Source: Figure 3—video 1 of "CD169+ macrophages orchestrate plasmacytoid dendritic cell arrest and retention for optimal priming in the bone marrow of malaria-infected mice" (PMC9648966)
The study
The authors use two-photon intravital microscopy of the tibial bone marrow in living, anaesthetised mice, uninfected or infected with Plasmodium yoelii YM, to examine how plasmacytoid dendritic cells (pDCs) behave around CD169+ macrophages (MP), and what the RNA sensor TLR7 and other signals do in this.

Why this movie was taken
It is the uninfected, steady-state comparison for the TLR7 experiments. Left panel: wild-type (WT) PTCRA-EGFP reporter mouse; right panel: Tlr7−/y PTCRA-EGFP mouse, lacking TLR7. EGFP marks pDCs (green). CD169+ MP (red) were labelled by intravenous anti-CD169-PE antibody 16 h before imaging. Each frame is an extended-focus view of a z-stack (methods: 5 µm slices over 50 µm). Each panel has its own clock: left about 17:05 to 46:32 (min:s), right about 29:35 to 59:10, so roughly 29.5 min each. Scale bar 20 µm.

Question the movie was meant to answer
How do pDCs behave over time in the marrow of uninfected mice, and does this differ between WT and Tlr7−/y animals?

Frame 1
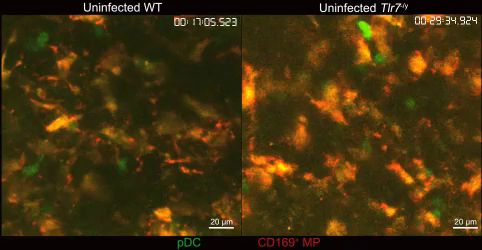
Bone marrow both produces and houses pDCs, sparse type I interferon specialists that live among resident macrophages. CD169+ macrophages form a fixed, branching network that, in other work, supports blood-cell development and clears blood-borne material; anti-CD169 given intravenously 16 h earlier has reached them here. TLR7 sits in pDC endosomes and detects single-stranded RNA, signalling through MyD88 toward interferon production. During malaria, parasite RNA can engage it. Without infection that trigger should be scarce, so this comparison asks whether TLR7 is needed for baseline pDC behaviour at all.

Both marrows begin with few, mostly separate pDCs in a dense macrophage meshwork, with no large pDC clusters. Several WT pDCs lie beside macrophages. In the Tlr7−/y marrow, one strongly EGFP-positive, elongated pDC lies near macrophages, while a dimmer, rounded one occupies a gap, probably filled with unlabelled blood-forming cells or a sinusoid. Macrophages carry thin processes in WT and look bulkier in Tlr7−/y, but local anatomy or labelling could explain that. The macrophages also emit in the EGFP channel, so mixed signal alone does not identify a pDC, and overlap in a projected stack does not prove contact. Motility cannot yet be judged.

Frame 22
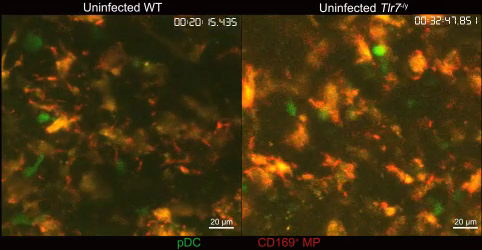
Without infection, pDCs patrol among stationary macrophages, and at least one does so without TLR7. In the Tlr7−/y marrow, the strongly EGFP-positive pDC travels roughly 20 µm alongside a macrophage in under three minutes, mostly within the first two, then slows, draws in its narrow rear and rounds up beside a dimmer pDC. That crawl-then-pause sequence fits amoeboid migration, in which actin pushes the front and myosin contracts the rear. Chemokines and adhesion probably guide it, though neither is visible here. The pause may reflect contact with its neighbour or simply a turn.

WT pDCs are active too. A faint EGFP body on one flank of a large macrophage fades, and within about 20 s a pDC begins to emerge on the opposite flank and grows bright, as expected if one cell slipped round or behind the macrophage, although a second cell rising from deeper marrow could look the same. Another pDC extends a slender process. A pDC newly apparent in the Tlr7−/y gap probably also came up through depth. The macrophages hold position, so tissue drift cannot explain the pDC movement. No large cluster forms, and so few cells cannot rank the genotypes by speed.

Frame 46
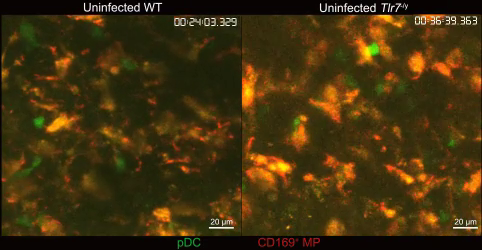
Steady-state pDCs make brief, reversible visits to macrophages, and losing TLR7 does not abolish them. In the Tlr7−/y marrow, the strongly EGFP-positive pDC leaves its pause, narrows against the neighbouring macrophage and is hidden within it for under a minute, while the macrophage's own EGFP-channel signal rises; it then re-emerges rounded on the same side and that signal falls again. The intact return argues against engulfment: the cell probably squeezed over or behind the macrophage, perhaps using adhesion, though projection cannot prove contact. A second pDC lengthens, reaches the tip of another macrophage and slides down its flank, roughly 13 µm in all. A third appears abruptly in a gap, barely travels and then dims, consistent with movement through depth.

WT pDCs stay more local here: the one beside the large macrophage rounds up and edges about 6 µm away, the elongated one reshapes in place, and another becomes distinct near a macrophage. Encounters stay loose. One small Tlr7−/y macrophage briefly has a dim pDC on each side, but no cluster forms, and this small sample still cannot establish a genotype difference.

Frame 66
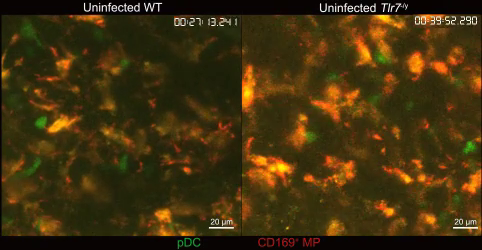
Baseline pDC patrolling continues without TLR7, and one pDC can apparently exchange one macrophage neighbour for another. In the Tlr7−/y marrow, the strongly EGFP-positive pDC leaves its macrophage, shifts roughly 8 µm to an adjacent one, then lengthens and dims against it, probably sinking deeper or passing partly behind. Farther off, a small pDC first stays put, then enlarges into an irregular, lobed cell and travels about 15 µm within two minutes. Its growing profile suggests that it rose into the imaged volume as actin-driven protrusions advanced it. A pDC overlapping another macrophage fades from view before one appears on the opposite side, consistent with crawling past, though it could be a different cell.

WT pDCs mainly probe locally: one edges back toward its large macrophage, the elongated one stays in place, and another narrows. This interval therefore shows longer displacements in Tlr7−/y, but differences in local anatomy or sampling could explain that. Neither marrow forms a cluster.

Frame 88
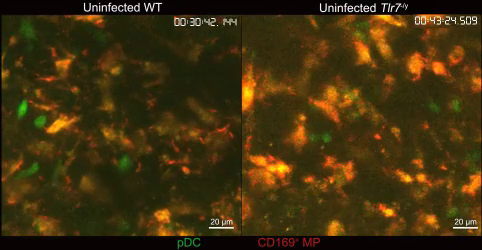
WT pDCs also make long excursions, which weakens the earlier impression that only Tlr7−/y pDCs range widely. A newly distinct WT pDC brightens near fine macrophage processes, probably rising from deeper marrow, then lengthens and crawls roughly 15 µm toward the pDC beside the large macrophage. That stretched profile fits amoeboid migration. The two remain separate, so this is proximity rather than clustering, and the macrophage-associated pDC barely moves. A second, dimmer WT pDC comes into view alongside a thin macrophage process and draws out into a strand, its centre advancing about 10 µm, as if squeezing through a tight space. Another rounds up in place.

In the Tlr7−/y marrow, the lobed pDC leaves the imaged area. A dim pDC crawls about 16 µm from among macrophages to the edge of the open gap, and a second becomes visible near it. The pDC beside another macrophage dims, then one is seen about 9 µm farther out, probably the same cell detaching. The strongly EGFP-positive cell narrows between macrophages and can no longer be followed. Resting and roaming therefore occur in both genotypes, suggesting baseline motility does not require TLR7.

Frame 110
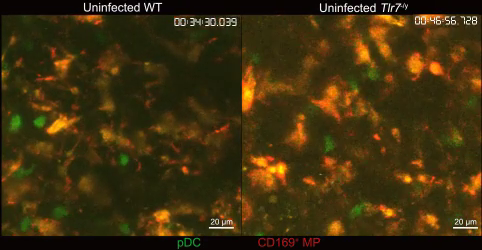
WT pDCs can now be seen both to turn back and to travel far. The stretched WT pDC rounds up, carries on roughly 20 µm past its macrophage-associated neighbour, then reverses and comes part of the way back. The outlines of the two stay several micrometres apart, so visible contact did not cause the turn. The strand-like WT pDC slips past macrophages, its centre moving about 30 µm in under a minute and a half, then gathers into a compact cell near a lower macrophage. Continuous intermediate positions argue for one cell, probably pouring its body through a narrow path toward its front. The pDC beside the large macrophage hardly moves, so its association outlasts the brief visits seen elsewhere.

In the Tlr7−/y marrow, a pDC emerges from a macrophage cluster and stretches toward the next macrophages. Its EGFP signal then resolves into two bodies about 15 µm apart, probably two overlapping pDCs separating; division is possible but unsupported. The pDC in the gap brightens and crawls roughly 25 µm in about three minutes to a faint macrophage, where it vanishes as that macrophage's EGFP-channel signal rises, so it probably passed over or behind it. Another pDC pulls clear of its macrophage, then largely stays put. Patrolling continues in both genotypes without a tight cluster.

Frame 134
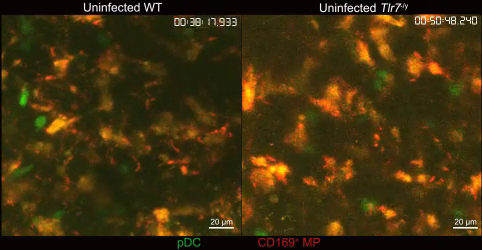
A roaming and an anchored pDC continue to share one WT niche. The WT pDC that had turned back stretches to about twice as long as it is wide and crawls some 20 µm along its return route in under four minutes, slowing at the end. It passes its neighbour with a gap of roughly 7 µm at the closest, so no contact is evident. The neighbour stays beside the large macrophage, rounded and almost still. Retention, probably by local adhesion or chemokine cues, therefore coexists with patrolling. A third WT pDC, which had also kept its place since the start, fades, probably by leaving the imaged depth.

In the Tlr7−/y marrow, a pDC emerges beside the faint macrophage where one had just vanished, probably the same cell. It stretches, crawls about 18 µm and fades. Another crosses roughly 15 µm of open marrow. Below the upper macrophages, one EGFP body settles beside a small macrophage while a second appears at a neighbouring macrophage's tip and extends to join it; the combined signal is nearly double that of the first alone. Two pDCs probably share this macrophage for a moment, although one stretched cell is possible. Contacts stay transient and no large cluster forms in either genotype.

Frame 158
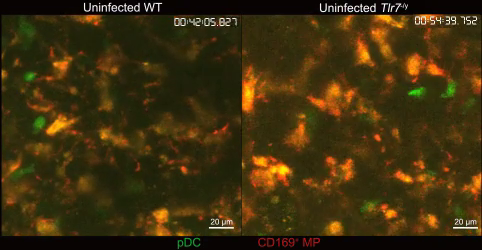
Without TLR7, pDC signal still moves round a macrophage, and a pDC then detaches and leaves quickly. In the Tlr7−/y marrow, EGFP first lies on one flank of a small, dim macrophage, then on both sides, then only on the far flank. What the near flank loses roughly matches what the far flank gains, and the macrophage's own EGFP-channel signal is raised meanwhile, as expected if one pDC crawls around or over it. Two bodies lay on the near flank at the start, however, so one may have passed while the other sank out of view. The pDC on the far flank then brightens and pulls free, covering about 9 µm in 40 s at its fastest, before stalling in open marrow with a tapered end. The stop-and-go pattern fits amoeboid crawling, and the brightening probably reflects a rise to a shallower depth. A second pDC brightens and becomes lobed while shifting only a few micrometres, probably probing locally. The two remain separate, and a dim pDC in the gap fades.

In WT, the roaming pDC continues about 18 µm farther, then slows and rounds up, while the pDC beside the large macrophage keeps its place. Roaming and retention thus persist in WT, still without clustering in either genotype.

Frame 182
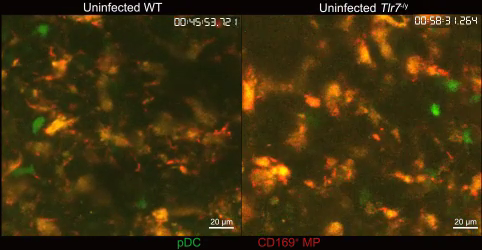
Without TLR7, pDCs still patrol through the depth of the marrow as well as across it. In the Tlr7−/y marrow, the pDC that stalled in open marrow dims, and a faint EGFP trace shifts steadily until a strongly EGFP-positive pDC appears about 20 µm away within three minutes. One cell probably dipped below the sharply imaged depth and rose again, though a replacement is possible. It arrives curved, then rounds up and stays nearly still, consistent with protrusions being withdrawn. Its lobed neighbour keeps reshaping locally. Another pDC enters the field and crawls about 20 µm in two minutes, stopping beside a dim macrophage. A macrophage's pointed arm becomes a compact body separate from the main cell while its neighbours hold position: these macrophages are sessile but probably not rigid.

In WT, the roaming pDC fades. A broad, dim pDC sends out a small bright tip that grows as the dim part shrinks, until a compact cell lies about 12 µm away, as if the body flowed into its front while rising. The pDC beside the large macrophage lengthens but stays, apparently retained for some 27 minutes. Roaming, local probing and absence of clustering persist in both genotypes, consistent with baseline behaviour not requiring TLR7.

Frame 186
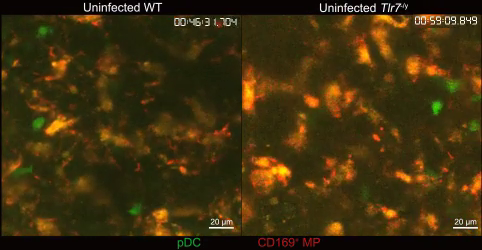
Steady-state pDCs stay motile to the end, moving in short bursts with or without TLR7. In the Tlr7−/y marrow, the pDC beside a dim macrophage first reshapes almost in place, then appears as a compact body roughly 10 µm away, with most of the shift within about 20 s. One cell probably extended a front and drew its rear in behind it, although replacement through depth is possible. The strongly EGFP-positive pDC and its lobed neighbour change outline but barely travel, consistent with local probing.

In WT, a dim pDC lengthens, then brightens and becomes compact about 6 µm farther from the nearest bright macrophage, probably crawling while rising. The retained pDC rounds up again beside its large macrophage, so its shape changes without detachment.

Over nearly 30 min, both genotypes show roaming, pausing and loose macrophage association without stable clusters. TLR7 therefore appears dispensable for baseline motility, though subtler differences would require tracking many cells.

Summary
Bone marrow pDCs are rare interferon-producing cells that crawl through a largely sessile network of CD169+ macrophages. Their stop-and-go movement and changing shape fit amoeboid migration, probably guided by chemokines and adhesion that are not visible here. Roaming cells of both genotypes typically moved at roughly 4–10 µm/min, near the mean of about 4 µm/min, without clear direction, reported for marrow pDCs elsewhere (PMC11254756).

In WT, a pDC emerged beside a large macrophage at about 18:20 and stayed within a few micrometres of one spot from about 21:00 to 46:31. Two others also stayed local, one fading at about 36:00. Two roamed. One approached the retained pDC by 30:42, passed it without visible contact, turned back at about 33:00 and retraced its route, travelling on until 42:05. The other thinned to a strand and crawled almost 40 µm between 29:07 and 31:58.

In Tlr7−/y, the strongly EGFP-positive pDC moved about 20 µm between 29:34 and 32:47, visited macrophages and was lost at about 41:30. Others crossed open marrow, slipped past macrophages (37:00–39:15) or converged briefly on one (about 50:30). Fading and reappearance suggest movement through depth.

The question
In uninfected marrow, pDCs roam, pause, turn, probe locally and associate loosely with macrophages without forming stable clusters, and these behaviours occur with or without TLR7. The WT evidence is clearest at 29:07–31:58 and 30:42–42:05; the Tlr7−/y evidence at 29:34–32:47, 43:24–46:18 and 54:39.

The movie answers partly. TLR7 is not required for baseline motility. This fits its known role: in malaria, pDCs need TLR7 for interferon output (PMC5085251), and RNA sensing through TLR7 activates the CD11a/CD18 integrin that clusters pDCs (PMC5693993), so neither should be strongly engaged without infection. Equality is not shown. In these fields WT held more stay-at-home cells: after six minutes roughly 45% of WT pDC area still overlapped its earlier position, against 10–15% in Tlr7−/y. One field per genotype, few pDCs and cells lost through depth mean that this could be sampling or local anatomy. Projection also leaves true contact unproven.

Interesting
1. One WT pDC stayed beside the same macrophage for about 28 minutes while another roamed past it. This could mark a retention niche or a less motile pDC state. Retention is well supported, its cause unknown. Tracking in 3D while blocking CXCR4 or integrins would test it.

2. pDCs seem to slip over, behind or around macrophages: in Tlr7−/y a macrophage's EGFP-channel signal rose only while a pDC was hidden (about 37:40–38:50), and in WT EGFP left one flank as a pDC emerged on the other (17:05–18:40). Macrophage surfaces may act as migration tracks. Confidence is moderate for passage and low for guidance, because overlap in depth could look similar. Photoconverting single pDCs, or imaging after CD169+ macrophage depletion, would help.

3. A Tlr7−/y macrophage's pointed arm gave way to a compact, separate body by about 56:35, still present at 59:09, while its neighbours held position. This could be process retraction or a second labelled cell moving out. The change is clear, its interpretation uncertain. A genetic macrophage reporter imaged in finer z-steps, in both genotypes, would separate these.

